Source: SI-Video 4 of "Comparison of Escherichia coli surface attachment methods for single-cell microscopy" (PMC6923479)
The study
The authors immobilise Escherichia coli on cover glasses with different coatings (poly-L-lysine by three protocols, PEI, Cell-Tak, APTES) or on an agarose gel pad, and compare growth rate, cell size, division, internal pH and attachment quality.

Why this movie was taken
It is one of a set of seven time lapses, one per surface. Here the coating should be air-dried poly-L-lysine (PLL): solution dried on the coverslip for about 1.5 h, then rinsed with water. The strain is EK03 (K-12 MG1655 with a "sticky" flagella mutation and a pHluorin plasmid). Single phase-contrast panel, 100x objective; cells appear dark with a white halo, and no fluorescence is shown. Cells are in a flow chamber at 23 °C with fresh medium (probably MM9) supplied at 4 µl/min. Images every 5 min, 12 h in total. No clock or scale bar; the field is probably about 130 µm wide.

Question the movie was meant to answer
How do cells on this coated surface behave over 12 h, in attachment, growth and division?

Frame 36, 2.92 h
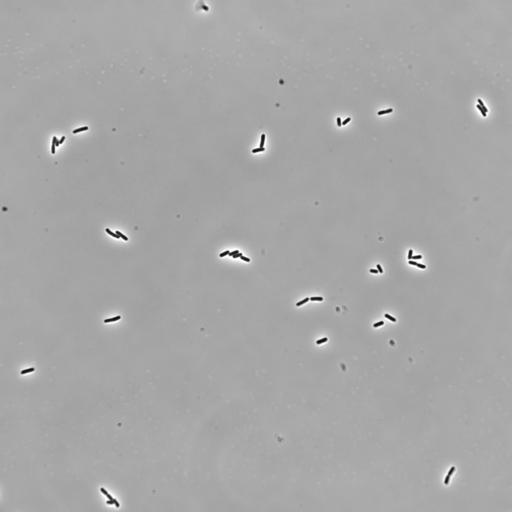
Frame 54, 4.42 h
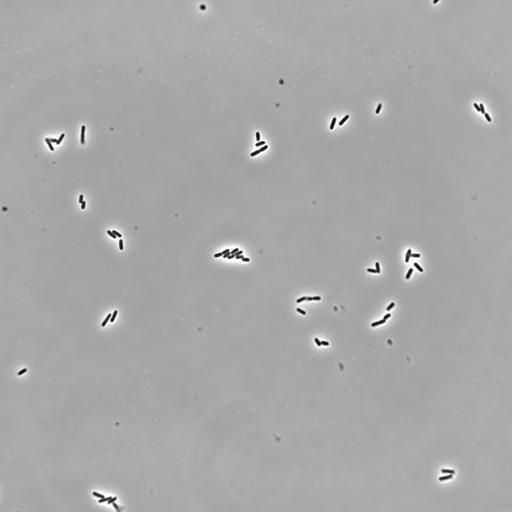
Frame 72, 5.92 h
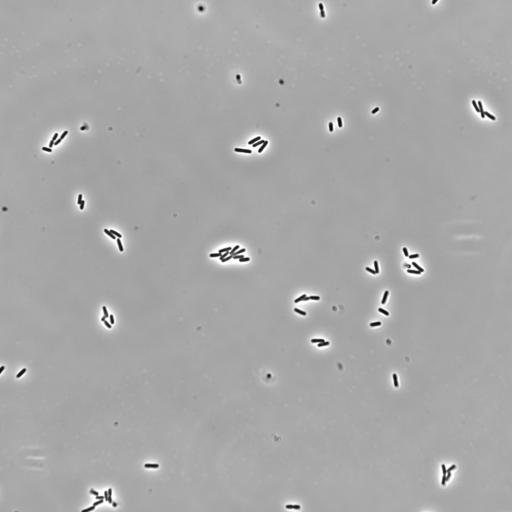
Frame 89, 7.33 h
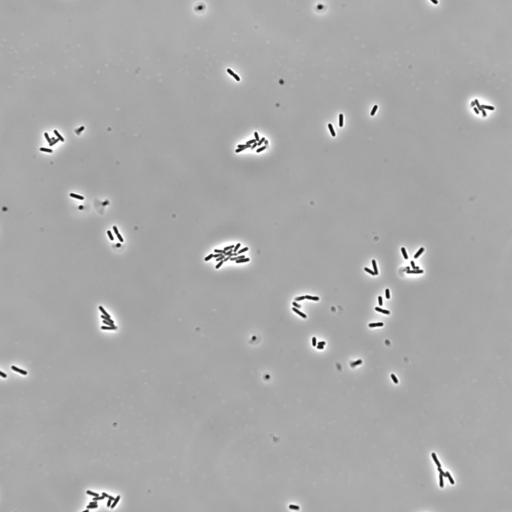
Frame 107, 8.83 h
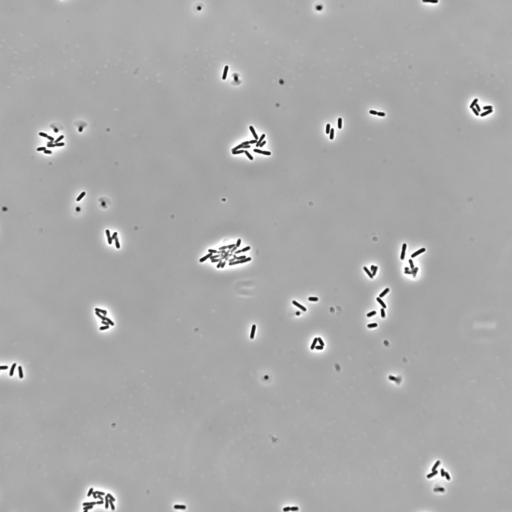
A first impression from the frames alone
A sister pair stays an almost unchanged V for about 5 to 6 h while neighbours pass through about two generations. Seen: the founder here lengthens and splits at about 2.9 h. Its daughters form a V that keeps its place and vertex in every sampled frame to 8.5 h, the arms lengthening only modestly. A third short arm shows at 7.83 h and is gone by 8.17 h, and three arms persist only from about 8.8 h. At a 2.5-3 h doubling time, two cells should have made about eight. Inference: either both cells repeatedly divide and shed the outer daughter, leaving the poles at the vertex anchored, or this pair grows slowly. The first would mean the poles made at the first division are the durable anchors; the second would be growth heterogeneity that whole-field counts hide. The notes do not follow this pair.

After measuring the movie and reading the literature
A V-shaped bacterial pair simply grew slowly
Two sister bacteria held a rough V shape for nearly six hours because both were growing slowly, not because they were dividing and losing daughters; a similar slow pair was seen in another movie of the paper, and why they were slow is unknown.

What could not be tested comes first: why the pair is slow. There is one pair, no fluorescence, and no census of sister pairs.

What can be settled is whether the V stands still because its cells divide and shed daughters, or because they grow slowly. Two cells are present in 70 of 70 frames from the founder's split at frame 35 to frame 104. The right cell divides after 350 min and the left after about 520 min. The brief third arm at 7.83 h is one blurred visitor in frame 95. Rod fits show steady elongation without resets in 2 of 2 arms: the right from 7.0 to 15.9 px at 2.4e-3 per min, the left from 6.1 to about 13.7 px at 1.5e-3 per min. The mother grew at 3.75e-3 per min, though early, when the paper reports that rates are still falling after the shift to 23 C. In the group below, six intervals by eye were 90-240 min, all shorter than both arms. So the observation is right apart from 'almost unchanged', since the angle changes from 78 to 43 degrees and the right arm doubles. The shedding reading and its inference about durable pole anchors are refuted.

Is such slowness ordinary? Probably. The paper plots similar slow cells in Fig 1B and SI Figs 2-3, with doubling times to about 370 min on some coatings. MOESM3, 1 of 5 other movies opened, has a V-shaped pair undivided for about 4.6 h. By component area, 6 of 51 tracks here are as slow as the pair.

Three results count against that reading. The left cell exceeds every plotted doubling time. Both cells fall outside the air-dried points, if that is the coating; file order suggests PEI instead, where two points lie near 355 min. And area rates understate rod-fit rates, so the fractions are rough.

Local conditions also remain open: the right-hand cluster was slow by area at frames 62-86 and the lower group slowed later, although it was fast while the V was slow. Shared inheritance is plausible, since sisters keep similar growth rates elsewhere (PMC7932692). Slow or arrested attached cells among dividing ones are known under flow (PMC11263347), at higher shear than the roughly 3 per s I calculate here.

I score it as a known kind of growth heterogeneity, useful mainly as a caution that sparse frames can suggest shedding where there is only slow growth.

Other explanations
1. Repeated division with shedding, poles anchored at the vertex: rejected, under 2%. 0 length resets in 2 arms over 70 frames, while divisions below are plain at the same cadence. Loss within one 5 min interval would still leave a length drop.
2. Arms replaced by newcomers: rejected, under 2%; 1 visitor, gone in one frame, both arms continue.
3. Tilt hiding normal growth: about 3%. Arms look sharp and evenly dark by eye (no flatness score computed), and division is delayed too.
Causes of the slow growth, all untested:
4. Strong two-pole attachment or flow. I compute wall shear near 3 per s from the Methods dimensions, below the lowest regime in PMC11263347; attachment strength was not measured.
5. Inherited or shared state (damage, plasmid burden). The mother's normal rate counts against an old lineage defect; no fluorescence or later generations to test it.
6. Local conditions. More open than I first wrote: the right-hand cluster beside the V was also slow by area while the V was (1.51e-3/min, frames 62-86, overlapping cells), and the lower group slowed later. Against: the lower group was fast at frames 36-90.

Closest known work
PMC6923479 (source, opened): same strain and setup; plots the wide single-cell spread; does not follow sister pairs.

Nearest outside paper opened: PMC11263347 (passages). Surface-attached E. coli under flow, dividers beside lagged dividers (over 160 min against a 40 min mean) and non-dividers that are more symmetrically attached. Same: slow attached cells among normal ones. Differs: shear 7-116 per s, about 1500 cells, lag or arrest where here there is continuous slow elongation.

PMC7932692 (passages): sister E. coli keep similar growth rates over several generations. Same: both sisters deviate together. Differs: microfluidic trap, many pairs.

PMC5559607 (passages): sisters individualise quickly after fission, for heat survival; different trait.

PMC546039, PMC6792439, PMC11578582: search abstracts only, not opened; old-pole ageing, a difference between sisters, whereas here both are slow.

Left as new: only one pair whose two members both slow relative to a normally growing mother; not enough for a finding.

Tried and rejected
- First zoomed montages were aimed too low and showed the neighbouring group; this became the positive control.
- Three-rod fit after frame 105 diverged; a two-rod fit was used. The right daughter's rate (1.21e-3/min) is unreliable because a third cell overlaps it.
- Component-area growth rates kept as rough context only; they disagree with rod fits, and some very slow tracks are specks or tilted cells.
- Speck drift track is invalid before about frame 35; only 36-104 used.
- Not done: a single-cell or sister-pair census of growth rates across the movies, a flatness score for the arms, and any pHluorin comparison (no fluorescence in the movie).

